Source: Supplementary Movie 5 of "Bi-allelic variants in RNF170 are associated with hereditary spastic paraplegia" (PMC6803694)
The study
The authors look for RNF170 variants in families with hereditary spastic paraplegia, a motor neuron disorder, and study RNF170 function in patient fibroblasts, in SH-SY5Y neuronal cells and in zebrafish, where they reduce the fish gene rnf170 with antisense morpholinos injected at the 1-2 cell stage.

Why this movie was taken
It is a touch-evoked motility assay on live zebrafish embryos at 48 hours post fertilisation (wildtype AB x Tup LF background). These embryos were injected with a morpholino against the translation start site of rnf170 (AUGMO), designed as a further check alongside two splice-blocking morpholinos. The matching control-morpholino embryos are in a separate movie (Supplementary Movie 4). The embryos are gently prodded with a blunt implement, the dark rod that enters the view. Single panel, ordinary light, no fluorescent marker; the colours are natural. No clock or scale bar is visible in the frames supplied, and the frame interval is not stated.

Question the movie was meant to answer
How do embryos injected with the rnf170 translation-blocking morpholino respond to touch?

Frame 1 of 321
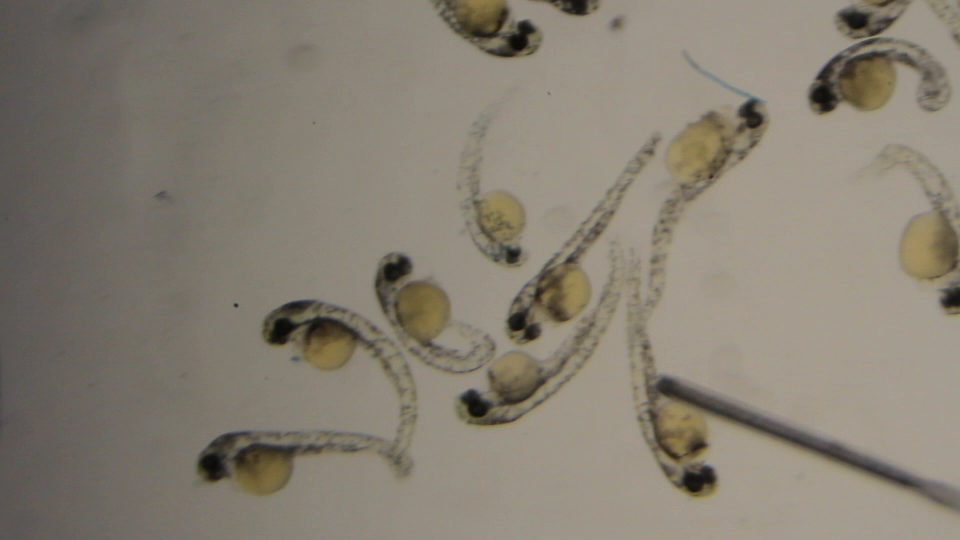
These zebrafish embryos are about two days old, when touch normally triggers a fast escape. In wild-type fish, Rohon-Beard neurons sense touch on the trunk and tail, and trigeminal neurons sense it on the head. They excite hindbrain reticulospinal cells, including the Mauthner neurons, and spinal interneurons. Motor neurons then contract the trunk muscle on one side in a sharp bend, followed by alternating swimming strokes. The prod tests this whole chain, from skin to muscle, so a weak response alone would not show which link fails.

The morpholino should block translation of rnf170. In cultured mammalian cells, RNF170 is an ER-membrane ubiquitin ligase that marks activated IP3 receptors for degradation, so its loss could disturb calcium release in neurons; that link is a guess here.

The embryos have pigmented eyes and melanophores along the trunk, and they still carry large yolks, so development has progressed. Yet many bodies are abnormal for this age: several trunks arch, and some tails hook back toward the yolk. One frame cannot separate fixed curvature from muscle contraction, but so many bent animals suggest a malformed body axis, which could itself hamper swimming. The rod tip lies against or just over one embryo's trunk beside its yolk, and no escape can yet be judged.

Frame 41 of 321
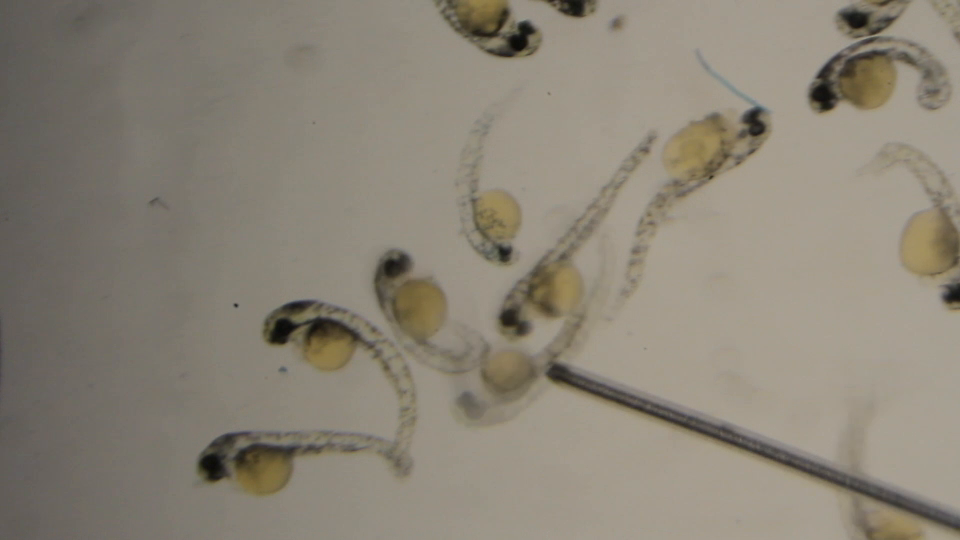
The first touched embryo completes a working escape: after a renewed prod near its trunk it blurs with movement, then travels headfirst, tail trailing, out of view within about a dozen frames. Being carried that far by the rod is unlikely, since the tip stays behind. In this animal, touch sensing, hindbrain and spinal relay, motor neurons and trunk muscle must all function at least partly. Its fairly straight body probably helped turn muscle contraction into forward thrust. Strength and latency cannot be scored without a time scale.

The rod then reaches a second embryo beside its yolk, and that body is now smeared, as is the tail of its curled neighbour. This may be the start of an escape or simply pushing. A blurred embryo at the lower edge could be the first one returning.

Most untouched embryos keep their arched or hooked shapes throughout, which supports fixed axial curvature over a passing contraction. Incomplete or variable knockdown could explain the differences between siblings.

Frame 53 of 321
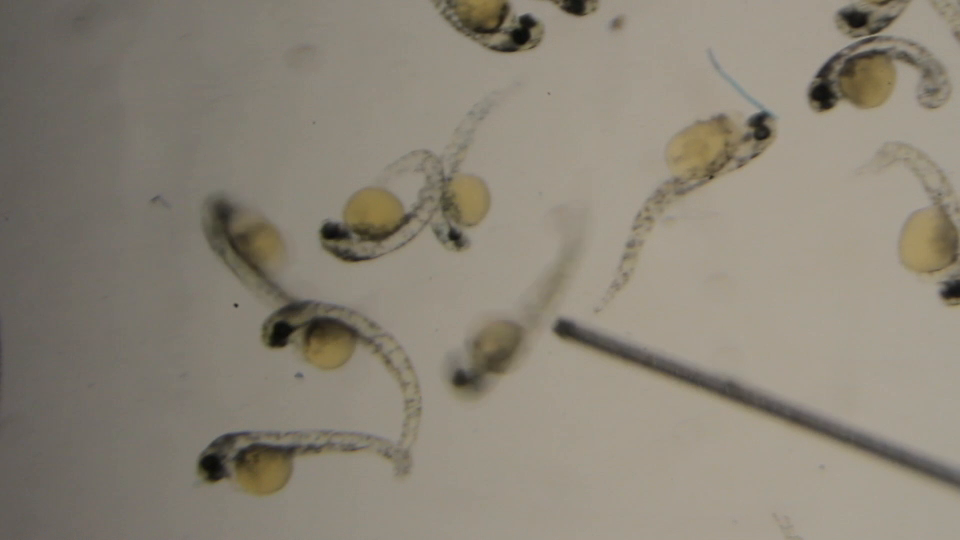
One prod sets off three unequal outcomes in a cluster of touching embryos. The straighter embryo beside the prodded one swims headfirst for more than a body length past its neighbours, its tail blurred throughout. The rod tip stays well behind, so rhythmic spinal output and trunk muscle are driving this swim. A bump from the rod or a sibling probably triggered it.

The prodded embryo blurs along its whole body for two or three frames, shifts a little, then holds an arched posture almost in place. It blurs again only at the end with the rod close by, so a second touch is possible. Its paler, unmarked yolk keeps it distinct from the swimmer, whose yolk carries dark patches, through the blur between frames 41 and 43.

The curled embryo swings round and coils its tail tightly over its yolk, then opens slightly, with little net travel. Its muscle probably contracts, though a push could contribute, and its curved axis may turn thrust into rotation. Overall, the touch circuitry is not silenced; the outcome seems to vary with body shape.

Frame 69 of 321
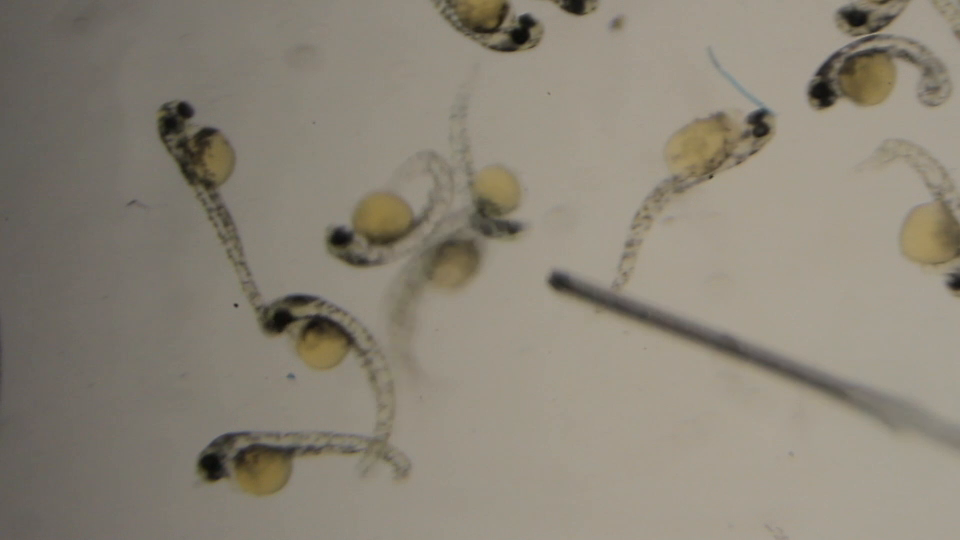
The embryo that had stayed arched near the rod now swims too, driving its whole body headfirst in a tight arc. Its tail blurs throughout, and it reverses heading while the rod tip stays roughly in place, so repeated trunk muscle contraction rather than pushing must power most of the trip. The rod lies over or against its tail early on, so a tail touch sensed by Rohon-Beard neurons may have triggered or prolonged this swim.

The arc bends toward the yolk side, the same side its trunk curves toward. A bent axis probably skews thrust and steers it in a loop, though uneven motor output from the spinal cord could do the same.

The first swimmer slows, stops and lies still with a straight body, so its bout ends by itself. The looping embryo finally runs into the resting pair, which shift, probably passively.

My earlier reading that the prodded animal mostly failed to travel was too early: it was delayed or needed another stimulus, but its swimming circuit works.

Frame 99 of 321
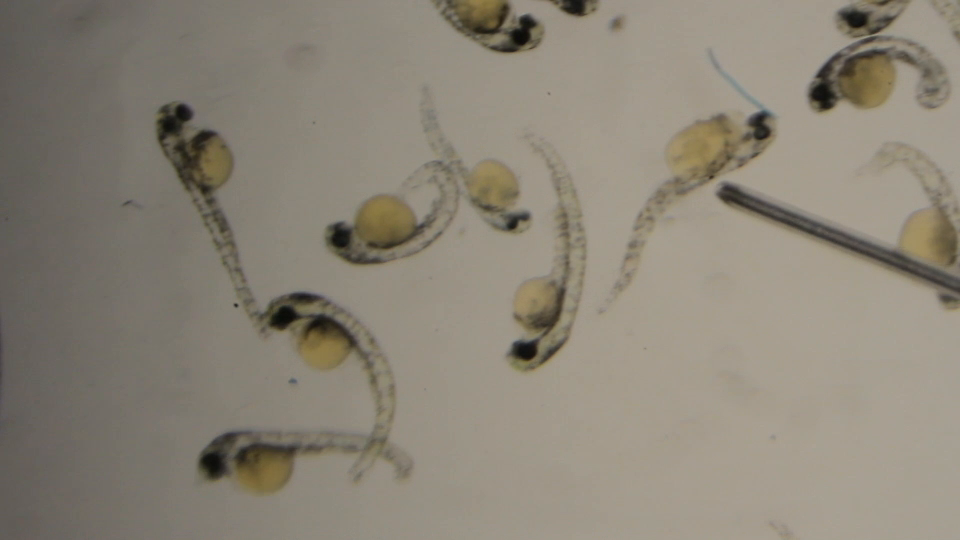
The looping embryo carries its swim past the resting pair and then ends the bout by itself. It keeps turning toward its yolk side, its heading swinging through well over a right angle, and moves clear of its siblings. By frame 84 it has almost stopped, with only its tail still blurred, and it then lies still through frame 99. The rod withdraws during the turn, so muscle driven by spinal circuits must be powering it.

At rest the embryo keeps a smooth arch, concave toward the yolk. A curve that outlasts swimming favours a fixed axial bend over sustained contraction and supports the idea that body shape skews its path, although biased motor output remains possible.

The two embryos it brushed shift slightly but start no clear swim; the contact may have been too weak to trigger one. The rod now waits beside another embryo's yolk and trunk without moving it, so that animal's stillness is not yet a failed touch response.

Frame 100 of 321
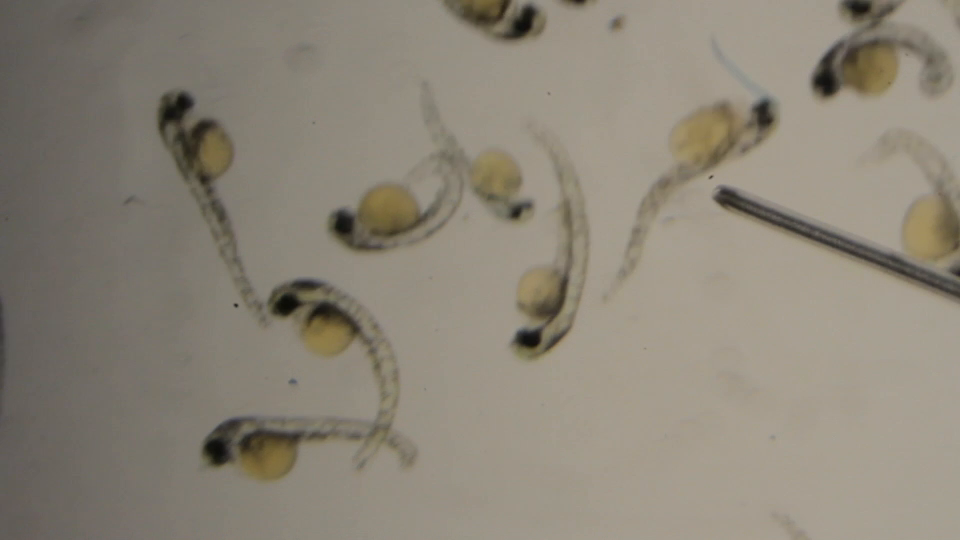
No embryo starts a swim here. All of them shift together by about the same small amount in the same direction, each keeping its own posture and its spacing from its siblings. A fibre lying among them moves too, while the rod tip stays nearly in place. Escapes would differ between animals in direction and bend the trunk, so this is passive transport, probably the dish or its water being nudged, and not muscle contraction.

The embryo that looped earlier still holds its arch toward the yolk, and its neighbours keep their hooked or straight shapes as they are carried. That fits fixed axial curvature, although one frame adds little. The embryo beside the rod ends slightly farther from the tip and has still not been clearly prodded, so its touch response remains untested. The nudge triggers no visible response yet, but this interval is too short to exclude a delayed one.

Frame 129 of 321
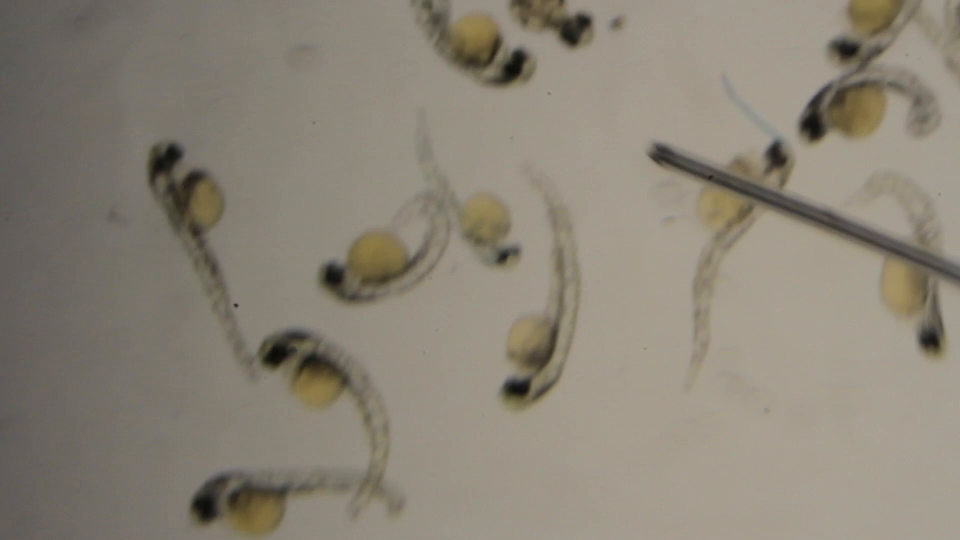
The embryo that was waiting by the rod is now touched on the trunk just behind its yolk, and it probably twitches without escaping. While the rod tip lies almost still on it, its tail blurs at frames 110 to 112 and the body rolls slightly about its long axis, yet the tail ends close to where it began. With so little rod movement, a brief trunk contraction is a good explanation, although downward pressure could also have rolled it.

A second movement, at frames 114 to 116, is different. The tail sweeps toward the rod's shaft side by about the same distance and direction as the rod draws back, while the head stays nearly in place, so the rod dragged it round. There is no sign of the sustained tail beating that powered its siblings' swims.

The rod approaches its trunk again from about frame 124 and no bout follows, but contact is unconfirmed. This embryo may respond more weakly than its siblings; the fault could lie in sensing, spinal relay or muscle, and a pinning rod or the fibre at its head could hinder it. The late shift shared by all embryos is passive, and their bends persist.

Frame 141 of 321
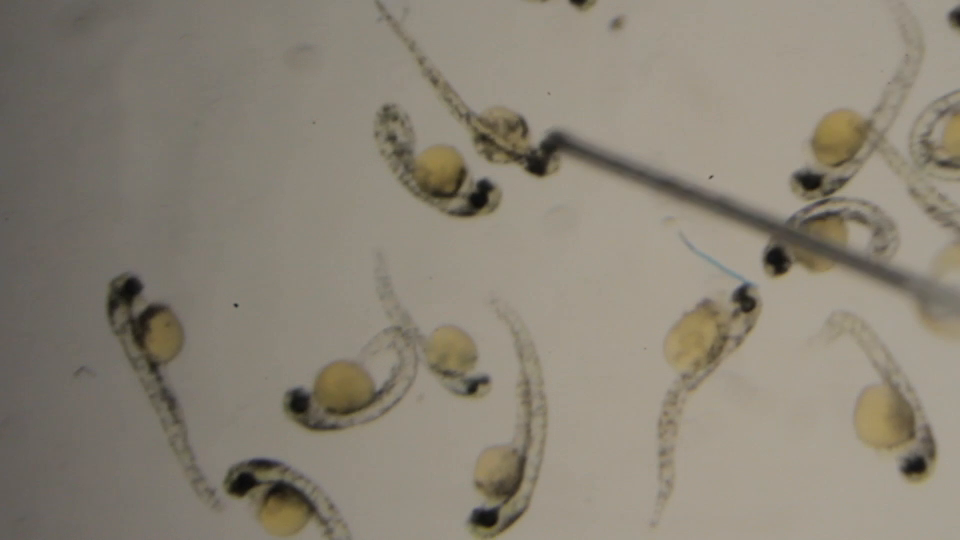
No embryo swims in this interval. The whole group, including animals far from the rod, is carried along by nearly the same distance with each posture kept, so this is the dish being repositioned and not muscle at work. The hooked and arched bodies ride along without changing shape, again favouring fixed axial bends.

The embryo with the fibre at its head is carried clear of the rod and stays still, so no delayed bout follows. It slides under the shaft without being dragged, so the rod is probably passing above it. The same caution applies to the arched sibling now beneath the shaft, whose stillness is not a failed response.

The rod tip reaches the head of a fairly straight embryo beside a curled one. A touch there would engage trigeminal sensory neurons rather than trunk Rohon-Beard cells. The tip is only just blurring there, and the head has not been displaced, so its response remains to be seen.

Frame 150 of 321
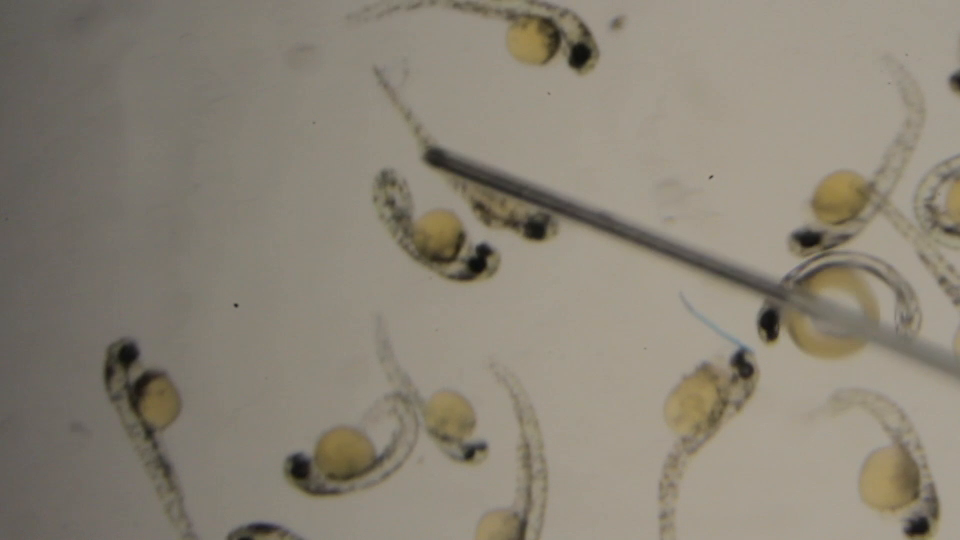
The straight embryo next to the curled one makes no visible escape as the rod tip moves from its head, over its yolk, to the trunk just behind it. Its tail keeps the same line, and its head holds its place relative to the curled neighbour, so trunk muscle is neither bending nor propelling the body. The group's shared drift is again passive transport.

This stillness is not yet a failed response, because nothing shows the embryo being pushed and the rod may be passing above it. If the tip did press, it would have reached trigeminal endings on the head and then Rohon-Beard endings on the trunk. Silence from both would point to a fault or high threshold downstream, in hindbrain, spinal cord or muscle.

Under the shaft, the arched embryo's yolk seems to swell and its tail to distort, but this is probably lensing by the water surface around the rod. An arched embryo carried in from the edge adds another bent axis.

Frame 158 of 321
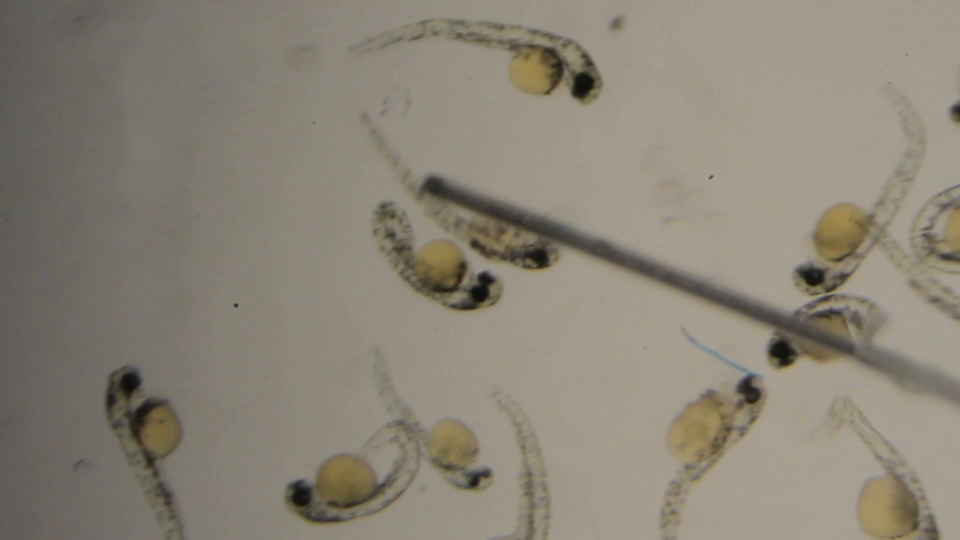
The straight embryo beneath the rod tip still makes no escape. It lies beside its curled sibling with no tail beating as the rod comes into sharper focus and then blurs again, probably because it dips toward the embryo's depth and lifts off. Relative to the sibling, its tail tip shifts sideways by about half a yolk diameter, gradually, while its head stays put. A light push on the trunk would pivot the body in this way, so contact is more plausible than before, although bending of light at the water surface may add to it. The shift is too slow for an escape bend. If Rohon-Beard endings were stimulated, the stimulus was below the threshold for a swim, or the relay to muscle was weak.

The arched embryo under the shaft returns to a normal-sized yolk while its tail now looks warped, supporting optical distortion at the water surface. The hooked sibling nearby gains an apparent tail kink, probably for the same reason, though a slow contraction cannot be excluded. All the others drift passively, keeping their postures.

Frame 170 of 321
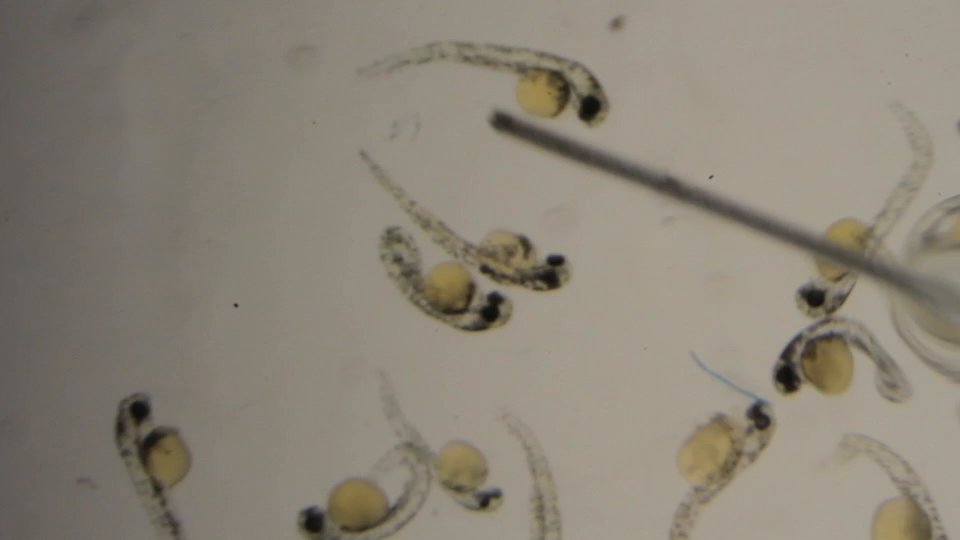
The straight embryo beside its curled sibling is now very probably touched, and it still does not swim. The rod comes into sharp focus over it twice, at frames 160 and 164, and as the rod presses across, its tail swings further toward the sibling by about half a yolk diameter while the head stays nearly in place. When the rod lifts, by frame 168, the tail springs part of the way back but the body keeps a new angle. Optical bending would vanish with the rod, so a real push pivoted it. The movement follows the rod, with no alternating tail beats, so it is passive handling and not a motor bout.

Trunk Rohon-Beard endings were therefore probably stimulated, which makes this a convincing unanswered touch. The stimulus may have been below threshold, or sensory, relay or motor output was weak; other siblings swam well.

The arched embryo freed from the shaft shows an intact yolk and a smooth trunk ending in a hooked tail, confirming that its swelling and warping were optical. The hooked sibling's tail kink softens too, so a slow contraction now looks less likely. The rod tip ends near the yolk and head of another arched embryo, which has not yet responded; the rest drift passively.

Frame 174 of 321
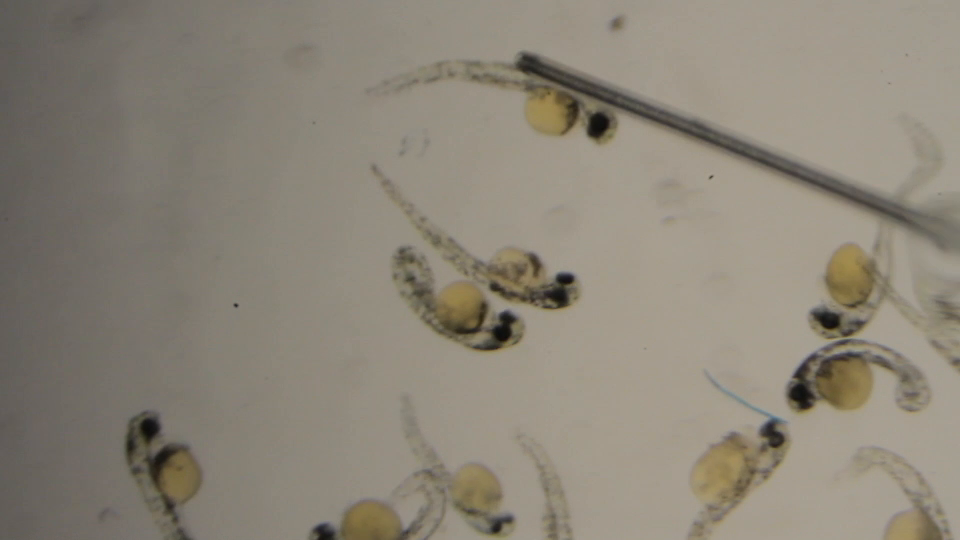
The arched embryo now under the rod does not start an escape. The rod passes from its yolk and head onto the trunk just behind the yolk and comes into sharper focus by frame 174, as though lowered to the animal's depth. Yet its trunk keeps the same arch and its tail does not beat. Its small shift matches that of its untouched siblings, so it is being carried with the dish. If the rod is pressing, trunk Rohon-Beard endings should be stimulated, but no indentation or push proves contact. The shaft also hides part of the trunk, and so few frames cannot exclude a delayed swim, so this trial remains open.

The embryo beyond the shaft seems to stretch its yolk and shift its tail, but this is probably bending of light at the water surface around the rod, as before. Its hooked neighbour and the straight-curled pair hold their postures, giving no sign of a late response to the earlier touch.

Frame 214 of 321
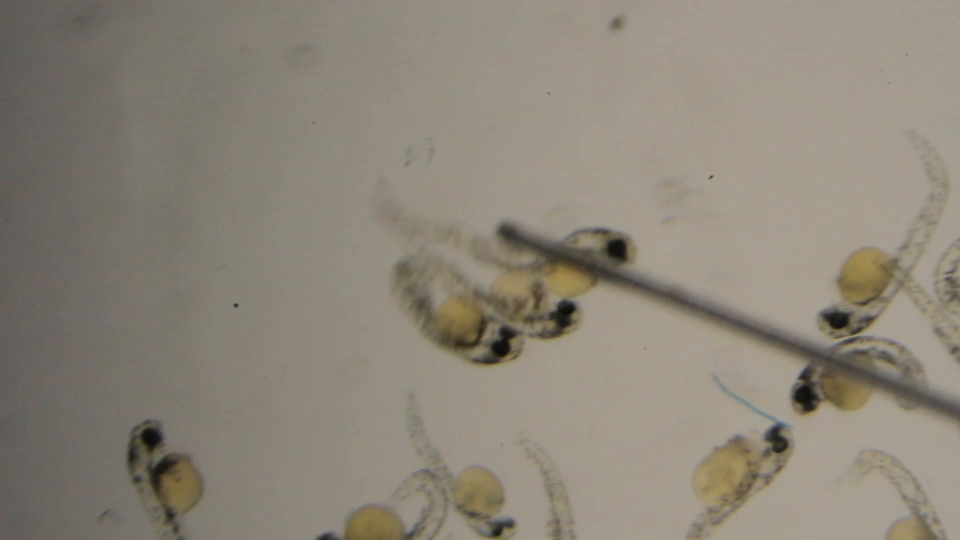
The arched embryo is touched near frame 182 and answers with what is probably one brief motor burst, but no swim. At frame 183 its head blurs and its tail is smeared across more than one position while the rod tip has barely moved. By frame 184 it has rolled to show both eyes with its tail lifted. Nothing further beats. It holds that pose until about 189, then rolls back onto its side with the arch restored by 192. The rod could have turned it, but a roll this sudden favours trunk contraction, so its Rohon-Beard endings and spinal motor output probably work at least briefly.

By frame 205 the rod has moved it sideways by almost two yolk diameters, arch kept. When the rod lifts off around frame 206 the body stays put, so pushing, not propulsion, moved it.

At frames 211 and 212 its head flips to the far side of the shaft, and its back behind the yolk now bends the opposite way, so the arch is not rigid. The rod pressing on the trunk could bend it passively, though contraction may help. By frame 214 it lies against the straight-curled pair with several tails blurred, from shoving or the start of activity.

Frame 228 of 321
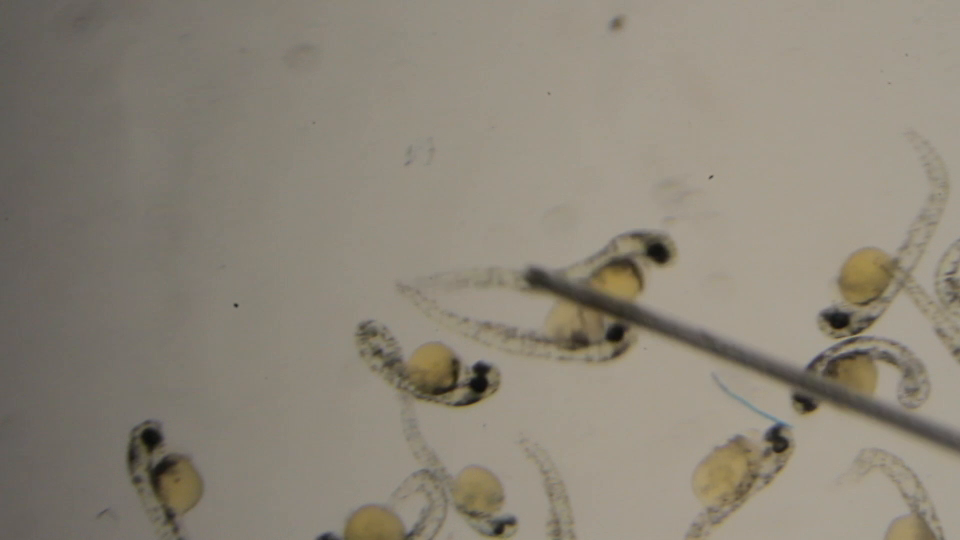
The paler-yolked embryo, which had lain straight beside the curled sibling, probably fires a brief motor burst that dies out almost at once. Its whole body blurs from frame 215 to 217, it swings round, and by frame 219 it has moved headfirst by only about a quarter of a body length and is still. The rod lies over the arched embryo rather than on it, and distant siblings stay put, so trunk muscle is a better explanation than drift, though a shove passed through the touching bodies could contribute. This animal ignored its own earlier touch, so its motor output is present but hard to evoke. It ends on its side, and its trunk now shows an arch that was hidden while it lay back-up. The curled embryo is bumped aside and keeps its hooked shape, probably passively.

From frame 219 it rests yolk to yolk with the arched embryo, which is the one nearer the rod and keeps its head raised even after the tip leaves its trunk. When the rod dips again near frame 226, the arched embryo tilts and shifts, and its partner rolls, with no tail beating: handling, not escape. Neither sustains a swim, so spinal rhythm, sensory drive or muscle may be weak.

